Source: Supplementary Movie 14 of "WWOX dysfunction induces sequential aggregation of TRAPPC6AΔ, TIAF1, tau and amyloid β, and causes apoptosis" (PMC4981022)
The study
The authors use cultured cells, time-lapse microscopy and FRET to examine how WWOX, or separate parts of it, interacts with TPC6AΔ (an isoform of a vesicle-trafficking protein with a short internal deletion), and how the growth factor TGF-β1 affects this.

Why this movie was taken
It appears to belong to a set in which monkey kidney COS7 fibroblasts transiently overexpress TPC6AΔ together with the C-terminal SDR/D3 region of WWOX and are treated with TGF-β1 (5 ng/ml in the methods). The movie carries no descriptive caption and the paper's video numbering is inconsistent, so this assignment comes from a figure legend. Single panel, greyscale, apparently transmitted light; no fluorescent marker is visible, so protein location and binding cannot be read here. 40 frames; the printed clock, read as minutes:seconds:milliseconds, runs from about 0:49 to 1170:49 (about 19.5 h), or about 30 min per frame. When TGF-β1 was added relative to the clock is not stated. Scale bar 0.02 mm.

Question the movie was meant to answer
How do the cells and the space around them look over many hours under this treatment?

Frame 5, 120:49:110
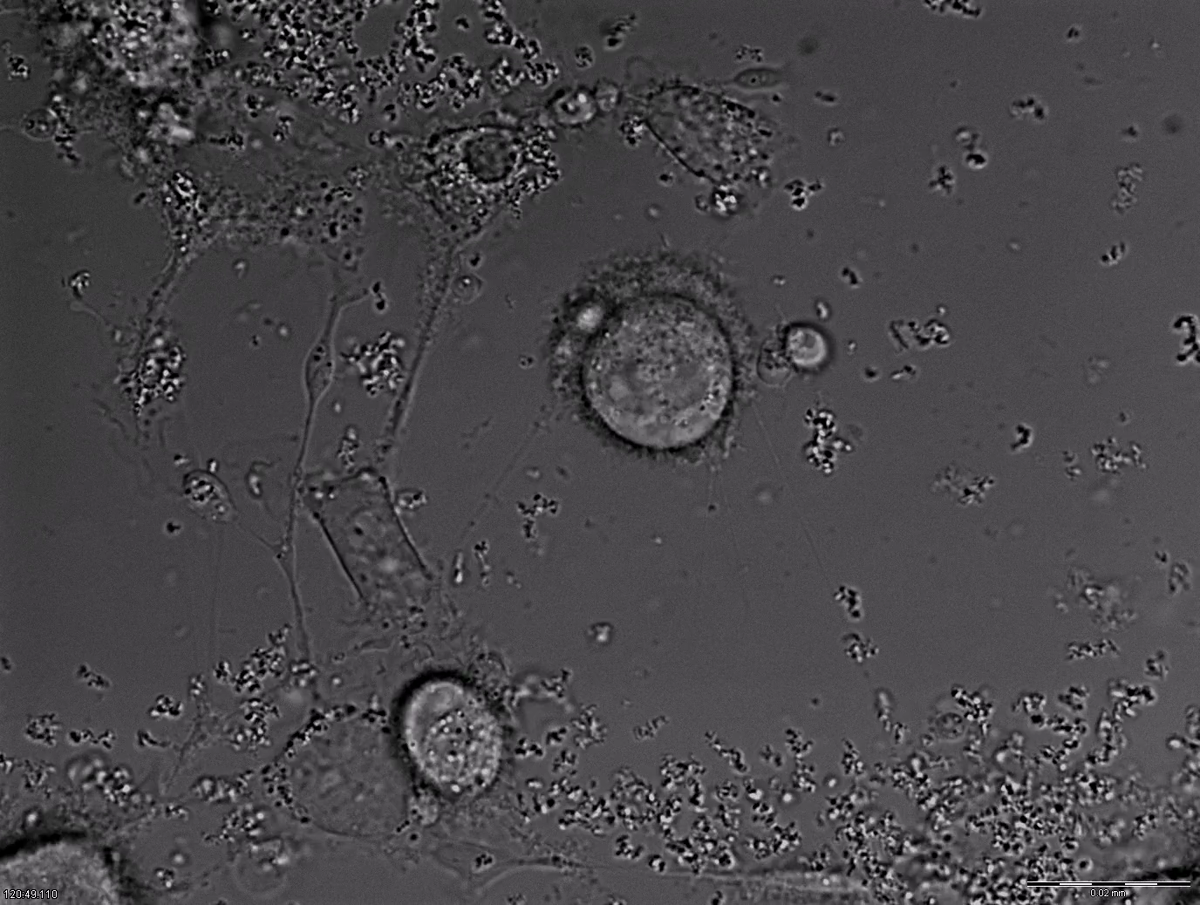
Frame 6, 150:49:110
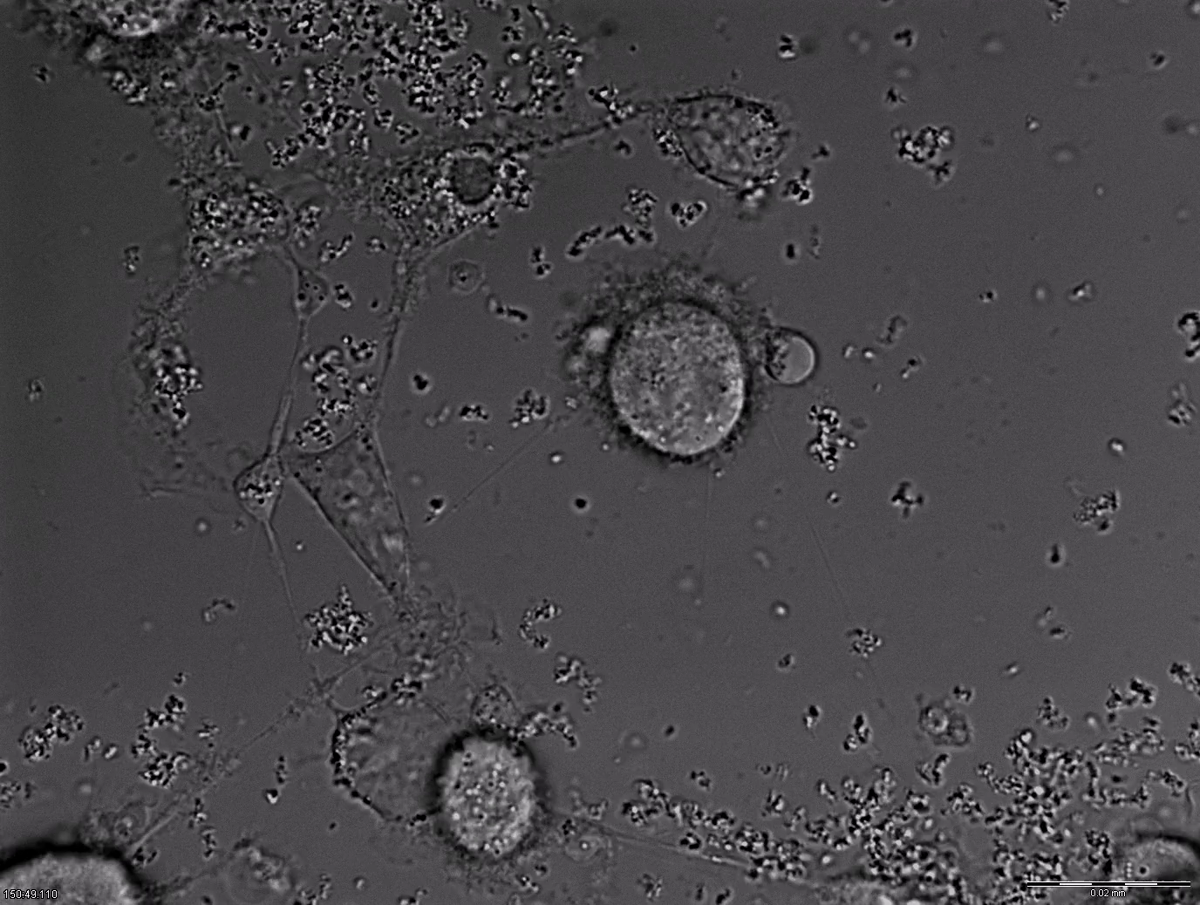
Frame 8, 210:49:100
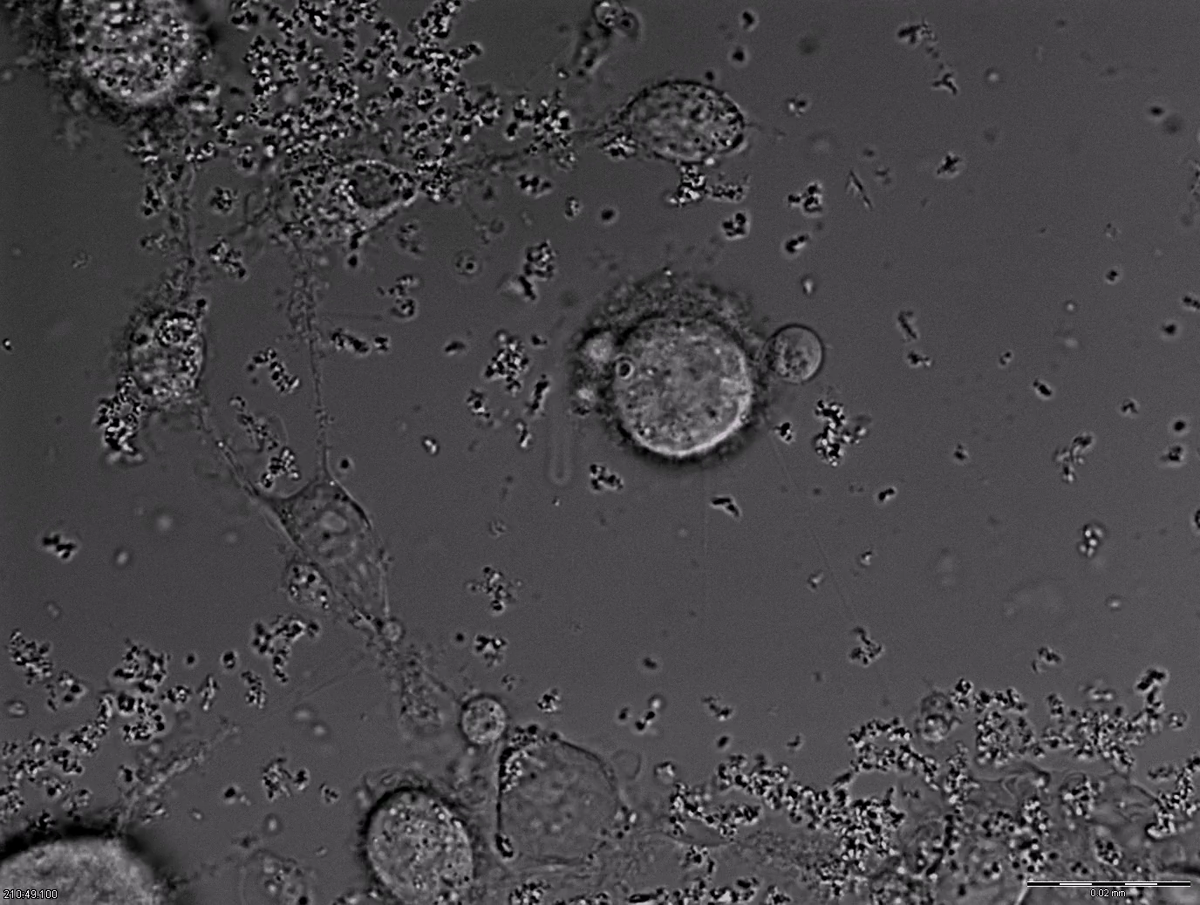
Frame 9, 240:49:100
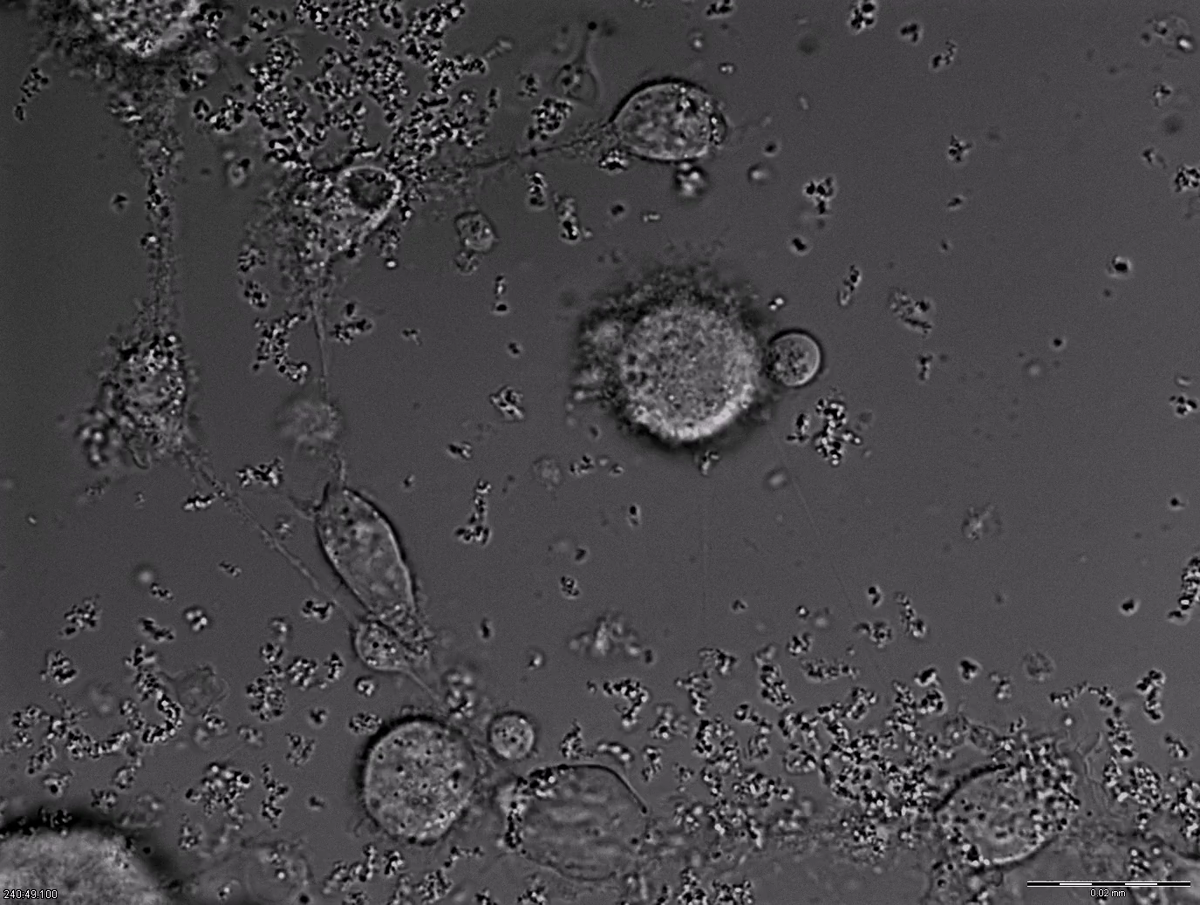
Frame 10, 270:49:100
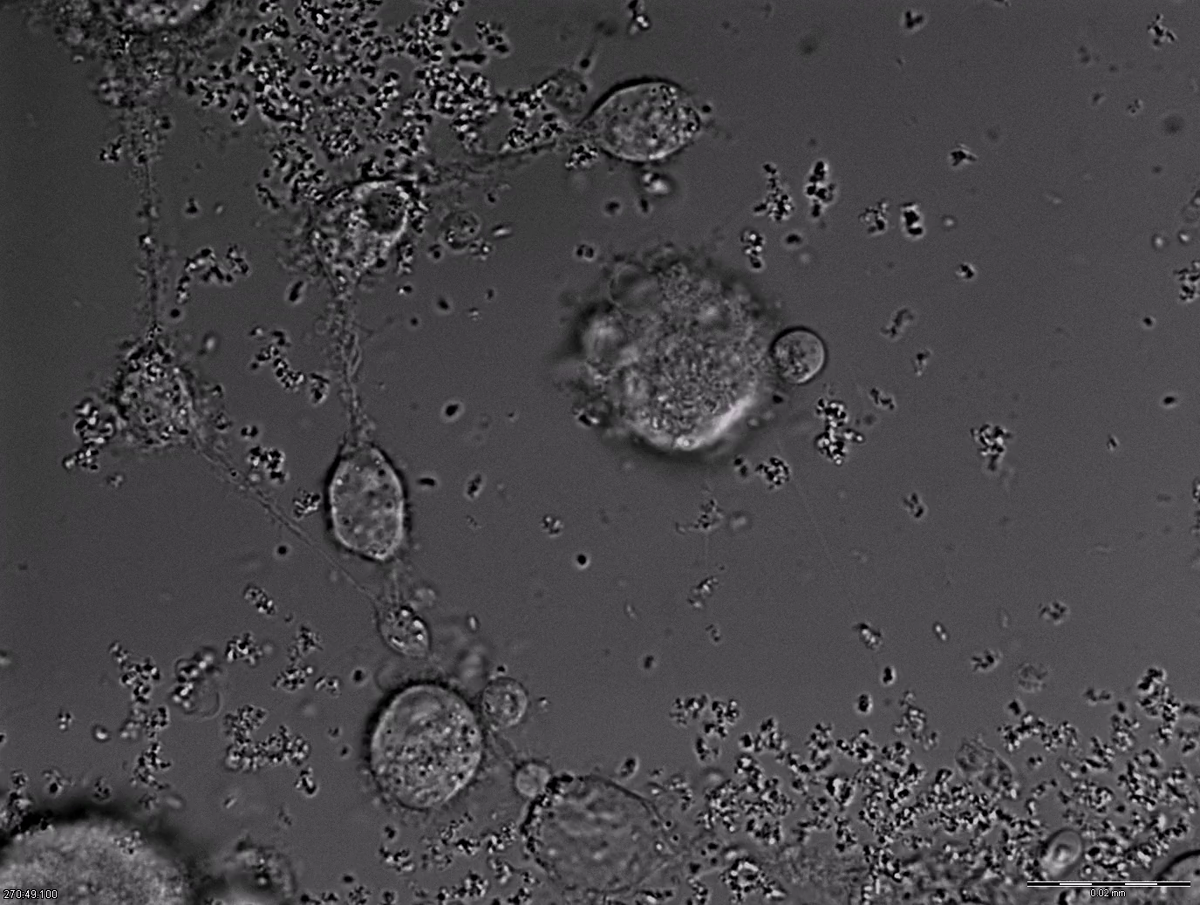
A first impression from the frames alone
A cell may gather extracellular granules at its edge, move them over its body and possibly engulf them, and it stays refractile to the end. Seen: around frames 5-6 granules line the margin of the flat sheet. In frames 8-15 dark granules still sit along its edge. From about frame 16 to 25 dark dots of similar contrast cover the rounded body, and they stay spread over it to frame 40. Its partner is nearly dot-free and shows nucleoli in frames 18-25. The notes mention capture at the edge, but not this edge-to-body sequence or the contrast between partners. Established: adherent cells can carry bound particles rearward on the cortex, and fibroblast-like cells can engulf particles. Inference: the dots are captured granules, on the surface or taken up. They could instead be the cell's own lysosomes or lipid droplets revealed by rounding; the lower round cell shows such dots in frames 5-10 without an obvious granule-lined margin.

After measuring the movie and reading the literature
Dots over one cell: own or captured?
In one cell, dark dots first seen mainly at the edge later cover the whole body, but the movie cannot show whether they are particles it collected or its own organelles, which similar dots in neighbouring cells make somewhat more likely.

The decisive tests, telling inside from outside and organelle from particle, cannot be run on this movie. It has no stain, no z-stack, and 30 minutes between frames.

What is seen, in one cell, is this. A pale oval cell has dark dots at its margin; later dots cover its body and stay to the end. Core counts go from 0 at frames 4-5, through 9-15 at frames 15-17, to 28-44 from frame 18. Its partner falls to 5-15 per 100 um2. The dotted cell stays refractile while the partner breaks up. The counts have a weakness: bright spots are nearly as frequent as dark ones inside cells, so they partly measure texture, although blank ground gives almost none.

Movement from edge to body is not seen. The rim does not empty as the core fills, so new dots must be added or revealed. No granule can be followed: the dot pattern matches from frame to frame hardly better than between unrelated frames. Turning or deformation would do the same, so this favours neither reading. Margin dots were there in frames 1-2, when open ground held few granules, but with an identical ring they number 14 and 8, against 13-25 later, which leaves room for addition from outside.

Other cells tilt the balance towards native organelles. At the standard threshold 4 of 4 other cells, and both blebs measured, have interior spots at 12-39 per 100 um2, as did the partner early on. At the strictest threshold this weakens: 3 of 4 reach this cell's range in at least one frame, in 6 of 16 measurements overall, and cell D never does. These cells also sat among granules, so they are not clean controls.

Two simple explanations for sudden visibility did not hold up. Projected area rose from 144 to 247 um2 as dots appeared, rather than shrinking, and free-granule sharpness shows no focus jump, although that proxy is crude. Free granules near the cell fell as dots rose, but so did those in the whole field.

Three fluorescence movies of the same field show that the dotted cell expresses weakly and its partner strongly, with no consistent signal at dots. No second transmitted-light movie was found among five opened.

I lean to native organelles, about 60%, with capture at about 33%. The paper reports exosome-like particles but, in what I read, no uptake. Uptake by non-professional phagocytes is known, so even the captured reading would be one unproven case.

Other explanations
1. Granules captured at the margin, then carried over the surface and/or engulfed, about 33%. For: granules touch the margin; same dot width (0.49-0.68 um vs 0.62-0.67 free, a check, near the optical limit); rim plus core total rises; cell intact; strict-threshold dots exceed those of D and most frames of C; near-cell free granules fell from 23 to 6 per 100 um2 in frames 13-18. Against: the whole field fell as well (216 to 88-133 in the test region after frame 14); no tracking; dots in other cells and blebs. 2. Granules merely lying above or below the cell, about 4%; the dots remain while the cell moves 25 um between frames 18 and 31. 3. Focus alone, about 2%: frames 16-17 looked different by eye, but the measured proxy shows no jump and the dots persist. 4. Tagged-protein aggregates, about 1%: fluorescence at dots z -1.1 to 0.9 in 15 of 16 tests, 3.1 in one; blurred, compressed images with no shown sensitivity to small dots, so a weak negative.

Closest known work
PMC2699028 (opened, passages): MDCK and Caco-2 cells internalise coated 2-um beads in 23-32 min, with quenching and pH dyes; same general process as the proposed reading, different cells and labelled particles. PMC3485219 (opened, passages): a smooth-muscle line, a non-professional phagocyte, engulfs aged red cells as apoptotic-cell models; nearest for uptake of dying material. PMC4981022 (source, opened): same movie set, particles reported, no uptake. PMC5386674 (passages): related WWOX death study, no uptake found. PMC9023195 (search abstract only): shed migrasomes taken up by surrounding cells. What would be left as new is only that one COS7 cell does this with death-associated granules, which is unproven.

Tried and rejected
Granule tracking: replaced by pattern matching, 0.23-0.38 for near frames against 0.24-0.28 for mismatched frames and 0.48-0.85 for free clusters; cell turning or deformation would give the same loss, so it favours neither origin. Fluorescence at dots: nothing consistent, low power. Dot width: uninformative. Local clearing: confounded by the field-wide fall; the test region also includes passing cells. Bright-spot control: dark counts are not specific for granules. Focus proxy: no support for a field-wide jump. Shrinkage: area rose as dots appeared. Expression: dotted cell dim, partner bright, one pair only.

